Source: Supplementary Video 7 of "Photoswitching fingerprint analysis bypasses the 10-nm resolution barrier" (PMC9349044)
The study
The authors build DNA origami carrying one Cy5 dye (reference) or four Cy5 dyes spaced 18, 9, 6 or 3 nm apart, fix them to coverslips by biotin-streptavidin-type binding, and record their fluorescence by dSTORM, DNA-PAINT and time-resolved confocal microscopy. They also study labelled receptors in cells.

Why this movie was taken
It is one of a dSTORM series (Videos 6-11) covering the reference and each spacing. This one shows origami with four Cy5 dyes 18 nm apart, in thiol photoswitching buffer, excited only at about 640 nm (roughly 5 kW per square cm) in a wide-field microscope. There are no cells. Single greyscale panel; bright spots are Cy5 fluorescence, and a dye is visible only while in its on-state. The four dyes on one origami lie well within one diffraction-limited spot. Stated as a 10 min recording at 5 ms per frame; the file holds fewer frames than that implies, so how it was sampled is unsure. No clock is printed. Scale bar 2 µm.

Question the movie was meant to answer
How does the fluorescence of the spots behave over time at this dye spacing?

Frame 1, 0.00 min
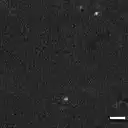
Each DNA origami anchored to this coverslip holds four Cy5 dyes 18 nm apart, so close that whichever dye emits, the light falls in the same diffraction-limited spot. From other dSTORM work, 640 nm light excites Cy5, and electron transfer from thiolate to the excited triplet or singlet now and then leaves a dark thiol adduct; the dye returns to its on-state when that adduct dissociates, by heat or by absorbing light, slowly and at random, and eventually bleaches [PMC13197066]. Dyes closer than about 10 nm can also pass energy to one another, so an on-state dye may excite, and so help reactivate, a dark neighbour. At 18 nm such transfer should be weak, and the movie asks whether the four dyes blink as nearly independent emitters.

Nearly all the dyes are probably already dark: only two spots are clearly lit and one or two more are faint, in a field roughly 17 µm across. Each bright spot is compact, as expected for an origami with at least one Cy5 on, but its brightness cannot tell us how many. Dark origami are invisible, so their number is unknown, and the fine background texture is mostly compression, not dim emitters. One frame cannot reveal switching rates.

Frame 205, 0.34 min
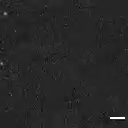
The origami are switching on in scattered, brief bursts while nearly all their Cy5 dyes stay dark. The lit population turns over almost completely between the moments sampled, with one to seven clear spots at a time and two now, both at sites dark at the start. New sites keep appearing, so many of the unseen origami still carry switchable dyes, which supports the earlier reading of a mostly dark population.

Two origami about 0.8 µm apart near the upper right each light, go dark and light again in the same place. They are therefore blinking rather than bleached or washed off, but a return could be the same dye or any of its three neighbours. The seven lit together at 0.28 min are probably chance overlap, since they are microns apart, far beyond energy transfer. The brightest may have two dyes on, or one on for the whole exposure. Sampling seconds apart cannot resolve on-times or test independence.

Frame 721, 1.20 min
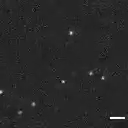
The origami still spend most of their time with all four Cy5 dyes dark, and reactivations are rare enough that the field is empty at 0.63 min and nearly so at 0.92 min before seven origami are lit at 1.20 min. Only about two are lit at any moment, but 78 different sites light at least once over this interval, so the switchable pool is far larger than the few seen together. Most emissions end within a second; one of the seven is an exception, lit at each second from 1.15 to 1.20 min.

The number lit varies about as much as independent random switching predicts, so the two groups of seven are probably the upper tail of chance, although two so early is somewhat more than expected. The seven now lit lie at least 1.5 µm apart, which excludes energy transfer between them.

One dimmer origami, cut by the left edge near the lower corner, behaves differently. It flickers on from about 0.4 min and by about 0.9-1.2 min is lit in most one-second samples, with widely varying brightness. A Cy5 there may cycle through short dark states, or the emitter may be a contaminant; the movie cannot tell.

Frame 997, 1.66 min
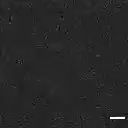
The origami have returned to sparse blinking, and the empty field now is a momentary gap, not a sustained dark phase. All seven lit at 1.20 min are dark one second later, so their emission ended quickly, by return to the thiol-adduct dark state or by bleaching; a single disappearance cannot separate the two. Single bright origami then light at different sites, and the fields at 1.58 and 1.66 min are empty, yet up to four are lit in the seconds between them.

About half of the 28 sites lit in this interval had already been lit earlier, so many origami keep switchable Cy5 after going dark. A falling average, about 1.2 lit at once against 1.9 before, could reflect some bleaching, but also chance.

The dimmer origami at the left edge near the lower corner keeps its unusual habit: it is lit in about half of the one-second samples up to 1.65 min, flickering strongly. Its repeated returns show that it is not bleached, but a site so unlike the rest is poor evidence for coupling among an origami's four dyes.

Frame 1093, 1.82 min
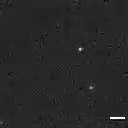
The origami continue sparse blinking, so the empty field at 1.66 min was a brief gap, not exhaustion of the Cy5 pool. One or two clear origami are lit at each of the six samples since then, at eight different sites. None of these is lit at two successive samples, so bursts generally end within about 1.6 s if the time labels are right. The exception is the dimmer origami at the lower-left edge, which is lit at most of these samples and still flickers.

One origami right of the field's centre is lit at 1.77 min, dark for the next two seconds and lit in the same place at 1.82. It therefore kept at least one switchable Cy5 and had not fully bleached. The origami lit at 1.71 min is also a return: the same site was lit at 0.00 and 1.03 min. In each case the same dye may have recovered from a dark state, or one of the other three switched on; an unresolved neighbouring origami is also possible. A return within about 3 s could suggest that one dye's activity promotes another's, but independent dyes can do this by chance.

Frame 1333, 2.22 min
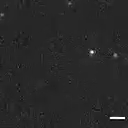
The origami continue sparse, scattered blinking, and increasingly the same structures are coming back, so the switchable pool is clearly not spent. After both origami lit at 1.82 min go dark, clear origami number none, two, none, one, one and finally four at the sampled moments. All four now lit had been lit at least once before, and one of the pair at 1.95 min occupies a site already lit at 0.00, 1.03 and 1.72 min. The brightest origami now lies about 1.6 µm from the one that relit at 1.82 min, so it is a different structure.

These returns after seconds to minutes are what dyes cycling through a long dark state would give, though one origami has four dyes that can each supply a return.

The four now lit are at least about 3 µm apart, far beyond energy transfer. Counts of zero to four around an average below two are about what random reactivation would give, and the earlier sevens can be the rare upper end of the same distribution. The three dimmer origami may have had a dye on for only part of the exposure. The edge origami at lower left is still lit in about a third of samples.

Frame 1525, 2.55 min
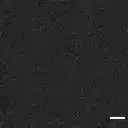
The origami have returned to full darkness after another run of sparse blinking, with switchable Cy5 still present. All four origami lit at 2.22 min are dark by 2.28 min, then two, two, two, none, one and none are lit at successive samples, at seven different sites. Several are returns: one of the bright pair at 2.33 min was lit at 1.50 min, and the dimmer one at 2.38 min was lit three times before. Sixteen of 22 sites lit in the interval had been seen earlier.

An average of about 1.3 origami lit at once, against 1.8 in the first minute, leaves room for a slow loss of Cy5 by bleaching, but the counts swing too much to establish it.

The two bright origami at 2.33 min lie about 4 µm apart and are both dark by 2.38 min, so they probably switched independently. Returning dyes still emit strongly, as at 2.49 min; the fainter ones may have been on for only part of the exposure. The flickering edge origami is almost silent in this interval, after being lit in about a third of the preceding samples.

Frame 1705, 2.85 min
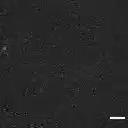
The origami keep blinking sparsely, with nearly every Cy5 dye dark at any moment and only rare returns to the on-state. From full darkness at 2.55 min, clear origami number one, two, none, one, none and now one faint one, at five different sites. The low sampled counts do not mark a decline: over the whole interval about 1.5 origami are lit at once, slightly more than in the interval before. The pair at 2.65 min lies nearly 4 µm apart, too far for energy transfer.

The bright origami at 2.60 and 2.65 min show that surviving dyes still emit strongly, and two of these sites stay or become lit again a second apart. The origami at 2.75 min was one of the seven at 1.20 min and had also been lit at 2.62, so its Cy5 had survived. The faint one now is likewise a site that has lit repeatedly since the first seconds, so it is a real origami, probably with a dye on for only part of the exposure. At the lower-left edge the flickering origami is active again.

Returns of this kind do not show coupling, because any of the four dyes could supply them.

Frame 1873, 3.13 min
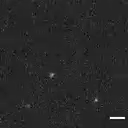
The origami continue to reactivate sparsely, and nearly all the sites now lighting are origami that have lit before: 18 of the 21 seen in this interval, leaving the edge emitter aside. After the faint origami at 2.85 min goes dark, one, one, none, two, two and now three are lit at successive samples, at nine different sites. That is more than the five sampled before, but about 1.3 are lit at once over the whole interval, no more than previously, so both numbers mainly reflect chance. The dim origami at 2.94 min is also lit a second earlier in the same place, so it is genuine.

The origami at 3.08 min and the brightest one now look like a continuation, but they lie about 0.8 µm apart. They are therefore probably two structures, one having gone dark within about 3 s as the other switched on, at a distance far too great for energy transfer. Bright emission this late shows that surviving dyes still fluoresce strongly when on. The edge origami at lower left is lit in about half of the samples, the only site so frequently on.

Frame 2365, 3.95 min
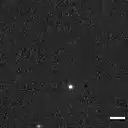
The origami are still reactivating nearly four minutes in at close to their early rate, about 1.7 lit at once over the interval, so a useful share of the Cy5 remains switchable. All three lit at 3.13 min are dark by 3.26 min. One, one, none, one, one and now two clear origami follow at the sampled moments. Most are familiar: 44 of the 56 sites lit in the interval had been lit before, including the one at 3.67 min, which belonged to the seven at 1.20 min. The brightest now shows that a returning origami can still emit strongly, though not how many dyes are on.

The dimmer origami at the lower edge lights at 3.63, 3.80 and 3.93 min in the same place, so three returns fall within about 20 s; it had also lit at 2.10 min. It probably switched on repeatedly, through the same dye or its three neighbours. Only the flickering edge origami at lower left has recurred more closely.

Returns in quick succession would follow if one dye's activity helped another's, but short dark states of a single Cy5 would give the same pattern.

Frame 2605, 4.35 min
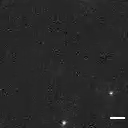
The origami go on blinking sparsely more than four minutes in, so bleaching has still not exhausted the switchable Cy5. Both origami lit at 3.95 min are dark by 4.01 min; then two, none, one, none, one and now two are clear, with fainter emission from one more each at 4.01 and 4.28 min. No clear site stays lit at the next sample, but over the longer record these are mostly returns: 28 of the 31 sites lit in the interval had lit before. One of the two now, for instance, was last seen at 0.67 min, a gap of more than three and a half minutes. At least one Cy5 on such an origami stayed switchable through a long dark period.

The two now lit are about 7 µm apart and probably switched independently. The repeat site at 3.95 min does not relight.

I earlier read these counts as a reactivation rate; strictly they reflect how many dyes are on at once, which also depends on on-time. A steady count could therefore hide slow dye loss offset by longer on-times or faster recovery, though little net loss is simpler.

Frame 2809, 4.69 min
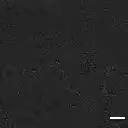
The field is dark again at this moment, with nearly all the Cy5 dyes probably held as thiol adducts or already bleached. Both origami lit at 4.35 min are dark by 4.41 min, then one, two, none, none, one and none are lit. Over the whole interval about 1.5 origami are on at once, the same as in the interval before, so the small sampled count is not a sign of loss.

The moderately bright origami at 4.41 min and the strong one at 4.46 min lie about 2 µm apart, so they are separate structures, not one source moving. The 4.46 min pair is about 10 µm apart, ruling out energy transfer between them. Their brightness shows that surviving dyes still emit strongly.

Several origami relight. The second of the 4.46 min pair was lit at 4.00 min, the one at 4.41 min also at 4.28 min, and almost every site used here had lit before. Recurrence after seconds to minutes is what slow dark states would give, and four unresolved dyes make it impossible to say which one returned. The flickering edge origami has become much rarer, lit in only three of 21 samples, so it may be bleaching.

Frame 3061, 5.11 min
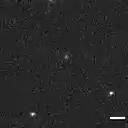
The origami are still blinking sparsely past five minutes, though fewer are lit at once, about 1.1 on average against 1.8 in the first minute. From darkness at 4.69 min, one, one, none, none, none and now three clear origami are lit, with fainter emission at 4.97 min and at the field's upper edge now.

One of the three, toward the lower right, stands exactly where an origami was lit at 4.35 min, so this is a relighting after about 45 s; another had been lit at 0.48 and 1.80 min. Each kept switchable Cy5 through a dark gap, by the same dye or one of its neighbours. The third, at lower left, had not been seen before. It lies about 1.3 µm from the origami at 4.76 min and 1.6 µm from the faint one at 4.97 min, so these are neighbouring structures.

The three are at least about 7 µm apart, and such a rise needs only random overlap. The lower average fits slow bleaching, with chance still possible. The flickering origami at the lower-left edge, active since 0.4 min, is last lit around 4.97 min; it may have bleached or entered a long dark state.

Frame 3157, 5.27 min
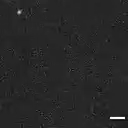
The origami keep switching on and their emission still ends quickly: all three lit at 5.11 min are dark at the next sample. One, one, none, one, none and now one clear origami follow, at four different sites, and none persists, so bursts generally end within about 1.6 s, as they did near 1.8 min. On-times have therefore not stretched to several seconds, though millisecond changes are invisible at this sampling.

Every one of the 11 sites lit in this interval had been lit before. The very bright origami at 5.14 min was the brightest of the seven at 0.28 min, and the one now lit was bright at 1.43 min. Individual origami thus keep switchable Cy5, and full brightness, for minutes. The 5.14 min origami is about 2.7 µm from the lower-left one it follows, so it is a separate structure, too distant for energy transfer.

The average number lit at once, about 1.3 over the last minute against 1.8 in the first, favours slow bleaching; slower recovery from the dark state or chance could contribute. The recurrences are compatible with independent dyes, and do not show coupling.

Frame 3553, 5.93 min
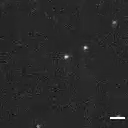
The origami are blinking steadily but less often than in the first minutes: about 1.3 are lit at once over this interval, against 1.8 in the first minute. The four now lit, and the nine clear sites caught at the six samples, are a favourable draw from that lower average. Slow bleaching remains the simplest reading of the fall, with chance a smaller part.

Enough Cy5 still escapes the thiol-adduct dark state to bring back known origami. All four now lit had been lit before, and 34 of the 37 sites used in the interval are returns. The weak signal at 5.82 min is the same origami lit at 5.49 min; it has come on several times since 0.27 min, so it is genuine and not compression. One near the upper edge, lit in the movie's first frame, appears in two short pairs of seconds around 5.5 and 5.7 min.

The four now lit are at least about 2.8 µm apart, too far for energy transfer. Repeated returns of one origami can come from one dye cycling or from its four dyes in turn, so they do not show coupling.

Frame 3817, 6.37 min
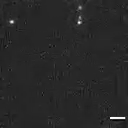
The origami continue random, sparse returns after six minutes, and the swing from a near-empty field to three lit at 6.30 and three now needs only chance. All four lit at 5.93 min are dark by 6.01 min; one dim, one, none and none then give way to the two groups of three. The three at 6.30 min are dark within about 4 s, and the topmost one now lies nearly 2 µm from its predecessor, so it is a different structure. About 1.4 origami are lit at once over the interval, much as in the one before.

Most are returns to known sites, not fresh ones: all three at 6.30 min had been lit earlier, and the topmost origami now was already lit in the first frame.

Two of the origami now lit are about 2 µm apart, with weaker emission between them, about 0.7 µm from the brighter one. The weaker spot was lit by itself at 3.32 min, so it is a third origami. Its distance is far larger than an origami's dye spacing and too great for energy transfer, so chance overlap in a crowded patch is simplest.

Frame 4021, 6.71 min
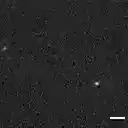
The origami have settled back into sparse, steady blinking, with individual Cy5 dyes returning briefly and most still dark. All three clear origami lit at 6.37 min are dark by 6.43 min; one, two, one, none, two and now two follow, at eight different sites. Most emissions end within a second, but the left-hand origami at 6.53 min stays lit, fading, over three successive seconds; one Cy5 in a long on-period or in rapid repeats would give this.

An origami lit near the lower right at 6.66 min lies about 0.8 µm from the brighter one at 6.49 min, so it is probably a neighbour, not a relighting. The two now lit are about 13 µm apart, excluding energy transfer between them.

Of the 22 sites lit in this interval, 20 had lit before. The sampled counts resemble those near 2 min, but over the full interval about 1.25 origami are on at once, against 1.8 in the first minute, so a modest, slow loss of switchable Cy5 still fits best. Slow dye loss could also be partly offset by longer on-times or faster recovery.

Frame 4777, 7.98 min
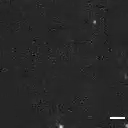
The origami are still switching on at a steady, low rate near eight minutes, so a useful share of Cy5 has survived and still escapes the dark state. After both origami at 6.71 min go dark, three, none, three (one dim), one faint, two and now four are lit. That is many for six samples, but over the whole interval about 1.4 origami are on at once, much as before, so it does not argue against the modest bleaching seen earlier. The four now lit are at least about 6 µm apart, too far for energy transfer, and 63 of the 67 sites used had lit before.

One origami below and right of centre, lit at 6.92 min, goes through a run of dim returns: it is lit in six of about 13 one-second samples from 7.35 to 7.55 min, always in the same place. The faint signal at 7.56 min is therefore genuine. One Cy5 cycling through dark states of a second or less would explain such a cluster, as would several of its four dyes taking turns or an unresolved neighbour. The run is brief, and most other sites show no such bunching, so it is not evidence of coupling at this spacing.

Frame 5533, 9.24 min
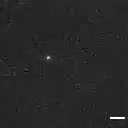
The origami have thinned a little further after nine minutes, to about 1.1 lit at once over this interval, but some Cy5 dyes still escape the dark state and emit strongly. All four origami lit at 7.98 min are dark by 8.19 min. One dim, one very faint, two bright, one dim, one dim and now one bright origami follow. The low average, against 1.8 in the first minute, continues to fit slow bleaching, though intervals in between have risen and fallen.

Recurrence is the rule: 51 of the 56 sites lit here had been lit before, about 20 of them light more than once within the interval, and several dim ones at the sampled moments are origami known from earlier. The very faint signal at 8.38 min, for example, is a site that has lit a dozen times. The dim origami may have been on for only part of an exposure.

The bright pair at 8.61 min lies about 16 µm apart, so energy transfer cannot link them. The right-hand one is about 2.4 µm from the edge origami at 7.98 min and is a separate structure. Repeated lighting shows surviving Cy5, but not whether one dye or several returned.

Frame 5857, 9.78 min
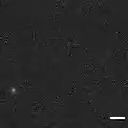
One origami at lower left has entered a run of repeated emission, the densest since the edge origami that flickered through the first five minutes. It is lit at 9.40 min, faint at 9.48, dark near 9.58, and from 9.65 min lit in most seconds up to now, always within about 0.1 µm. It therefore has not bleached, and its brightness rises and falls from second to second. One Cy5 may be cycling through short dark states, or several of its four dyes may be taking turns. Two overlapping origami or an atypical dye are also possible. Another origami about 0.4 µm away has lit briefly many times before, most recently at 9.33 min, and is distinct from this one.

Other sites also recur, but usually as single brief returns seconds to minutes apart, so what sets this origami apart is how closely its emissions follow one another. One or two such cases among roughly two hundred sites cannot show coupling, and transfer at 18 nm should be weak.

Elsewhere blinking continues as before: the origami lit at 9.24 min is dark at the next sample, and nearly all other lit sites are returns. Some switchable Cy5 thus survives nearly ten minutes, with a modest loss.

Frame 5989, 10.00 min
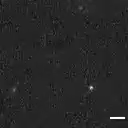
The lower-left origami has settled into nearly sustained emission: it is lit in almost every second over about 13 s, within about 0.1 µm. It dims until it nearly disappears around 9.89 min, recovers by 9.96 and is weaker again now, so leftover compression signal cannot explain the run. A Cy5 there is probably slow to enter the thiol-adduct state or cycles through dark states much shorter than a second. My "taking turns" reading now looks less likely, since four dyes as mostly dark as those elsewhere would rarely be lit at almost every sample. A fluorescent contaminant is also possible. It resembles the origami at the lower-left edge, which flickered in the same way from 0.4 to about 5 min before going dark. Energy transfer at 18 nm should be very weak, so these two sites are poor evidence for coupling.

Elsewhere origami still blink independently, and nearly all are sites lit before. The bright one now lies about 1.5 µm from one lit at 9.85 min, so it is a separate structure. Leaving the edge emitter aside, the second five minutes held about a sixth fewer lit origami than the first, so most switchable Cy5 survives to ten minutes with a slow loss.

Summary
Each anchored origami carries four Cy5 dyes 18 nm apart that share one diffraction-limited spot. From other dSTORM work, 640 nm light drives on-state Cy5 into excited states from which thiolate can form a dark adduct. Occasional release of the thiol restores fluorescence until the dye bleaches [PMC13197066].

Most dyes were probably already dark at 0.00 min. Scattered origami then emitted briefly, on average 1.4 at a time from roughly 200 sites, so each was lit less than 1% of the time. Fewer than a tenth of spots were still or again lit in place one second later, apart from two persistent emitters. Most sites were lit more than once, many in both halves of the recording. Lit origami fell slowly, from about 1.8 per moment in the first minute to 1.3 in the last five. Two origami behaved differently: one at the lower-left edge flickered from 0.4 to about 5 min, and one at lower left emitted almost continuously at the end.

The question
At 18 nm spacing, origami blink sparsely as compact, mostly brief bursts for ten minutes, with recurring sites and a slow decline of about a sixth between halves. The number lit varies almost exactly as independent random switching predicts. The frames at 0.00, 2.22, 4.35, 6.37 and 10.00 min show sparse spots on a dark field; the returns at 1.77-1.82 min, and one site at 4.35 and 5.11 min, show recurrence.

The companion movies set this in context. The first minute holds about 13% of all detections here, 10% in the single-dye reference and 13% at 9 nm, but 24% at 6 nm and 49% in one 3 nm movie. The 18 nm origami thus lack the early burst of closely spaced dyes, as expected if energy transfer between them is negligible. Each is a single movie of a different density, and spot behaviour between origami does not prove independence within one. Frames a second apart hide 5 ms on-times, and brightness does not count dyes.

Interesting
First, two origami emitted persistently, with strongly varying brightness. One Cy5 in each may resist thiol trapping or cycle through short dark states; contaminants are possible. The persistence is certain, its cause is not. Full-rate traces, photon antibunching and different thiol concentrations could test it.

Second, origami keep switchable Cy5 for the whole recording: a site near the upper edge was lit at 0.00 min and about a dozen times more, to 10.00 min, within a few tenths of a micrometre. Close neighbours could contribute; confidence is moderate to high. Drift-corrected localizations and DNA-PAINT of the same origami would test identity.

Third, seven origami were lit together at 0.28 and 1.20 min. Distances exclude energy transfer, and because the counts overall match random switching, chance is the likeliest cause, although two so early is mildly unusual. Full-rate counts and logged laser power could settle it.

